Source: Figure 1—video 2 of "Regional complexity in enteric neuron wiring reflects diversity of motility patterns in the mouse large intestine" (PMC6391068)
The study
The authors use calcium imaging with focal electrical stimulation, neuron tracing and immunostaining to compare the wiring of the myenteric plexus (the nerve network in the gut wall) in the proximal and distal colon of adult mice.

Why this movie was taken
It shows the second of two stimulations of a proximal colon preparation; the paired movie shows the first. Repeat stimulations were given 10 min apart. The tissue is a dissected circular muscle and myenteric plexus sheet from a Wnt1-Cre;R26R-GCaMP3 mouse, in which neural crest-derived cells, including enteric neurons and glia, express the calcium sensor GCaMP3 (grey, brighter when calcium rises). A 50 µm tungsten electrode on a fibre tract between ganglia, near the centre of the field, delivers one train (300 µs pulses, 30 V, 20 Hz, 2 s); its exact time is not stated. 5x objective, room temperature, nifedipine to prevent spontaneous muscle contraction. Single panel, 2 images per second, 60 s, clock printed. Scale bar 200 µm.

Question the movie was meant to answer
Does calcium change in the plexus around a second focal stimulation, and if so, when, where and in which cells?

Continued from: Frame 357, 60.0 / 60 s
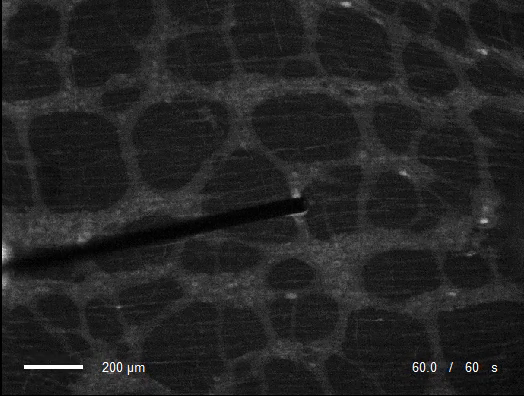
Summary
The myenteric plexus is a mesh of neuron- and glia-containing ganglia joined by axon tracts over the circular muscle. It stayed quiet until 9.5 s, lifted faintly at 10.0 s, and at 10.5 s, as "ES 2" appeared, GCaMP3 rose strongly in the stimulated tract on both sides of the electrode, its branches, fine fibres over the muscle and a few cell bodies. Selected cell bodies, about 250 in all, then brightened in several parallel ganglia up to about 1 mm away. Axons led, with over half of their rise by 10.5 s; cell bodies peaked near 12.5 s. After the label went, axons cleared first, and half of the typical cell body's signal was gone by 15.5 s and almost all by 24 s; the slowest cells took until 40–46 s. The plexus was near baseline at 60 s, except the tract at the electrode, with no rebound or visible glial wave. Conducted firing followed by slow calcium clearance explains most of this.

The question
Yes: calcium rises around the second stimulation. This is clear for timing and location, but only partly answered for cell identity. The 10.0 and 10.5 s frames mark the onset, 11.5 and 12.5 s the spread through cell bodies, 24.0 and 60.0 s the recovery. Responders lie both along and across the muscle fibres, near and distant, among dimmer neighbours, and distant cells are hardly later than near ones. Ringed somata and fast onset indicate mainly neurons, but without markers neither subtype nor a small glial contribution can be settled. Over 90% of these cells also responded in the paired movie of the first train. Nor does the movie separate direct axonal from synaptic activation; elsewhere in mouse proximal colon, responses to stimulating a tract several millimetres away needed nicotinic or 5-HT3 receptors (PMC8365335).

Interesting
1. The sheet moved twice. Far-side ganglia slid up to about 25–30 µm toward the shaft side and the electrode, peaking at 13.5 s and returning by about 17 s; then both sides converged on the stimulated tract by about 22 µm in total, peaking near 21.5 s. Both movements recurred with the same timing after the first train, so they are evoked (high confidence). Nerve-driven contraction, relaxation with rebound, or direct muscle stimulation remain possible despite nifedipine. Test with tetrodotoxin, atropine and a nitric oxide synthase blocker while measuring force.

2. Cell bodies recovered at very different rates, and about one in twenty held or raised their calcium for 4–5 s after the train. Slow synaptic firing or internal stores are likelier than slow pumping for these. Confident in the spread, not its cause. Test with simultaneous voltage recording, then immunostain the same cells.

3. One compact cell beside the stimulated tract brightened from about 18 s, peaked near 23–28 s and faded by about 46 s, with nearly the same course after the first train. It could be a glial cell answering released ATP, since glia are smaller and respond late (PMC5816811, PMC3801083), or a slow neuron. Confident in the delayed response, not in identity. Test with purinergic blockers and S100β/HuC/D staining.

The tract at the electrode stayed 20–30% above its level before the train at 60 s. Reflection adds only a constant part, so slow axonal recovery or mild injury is likely.

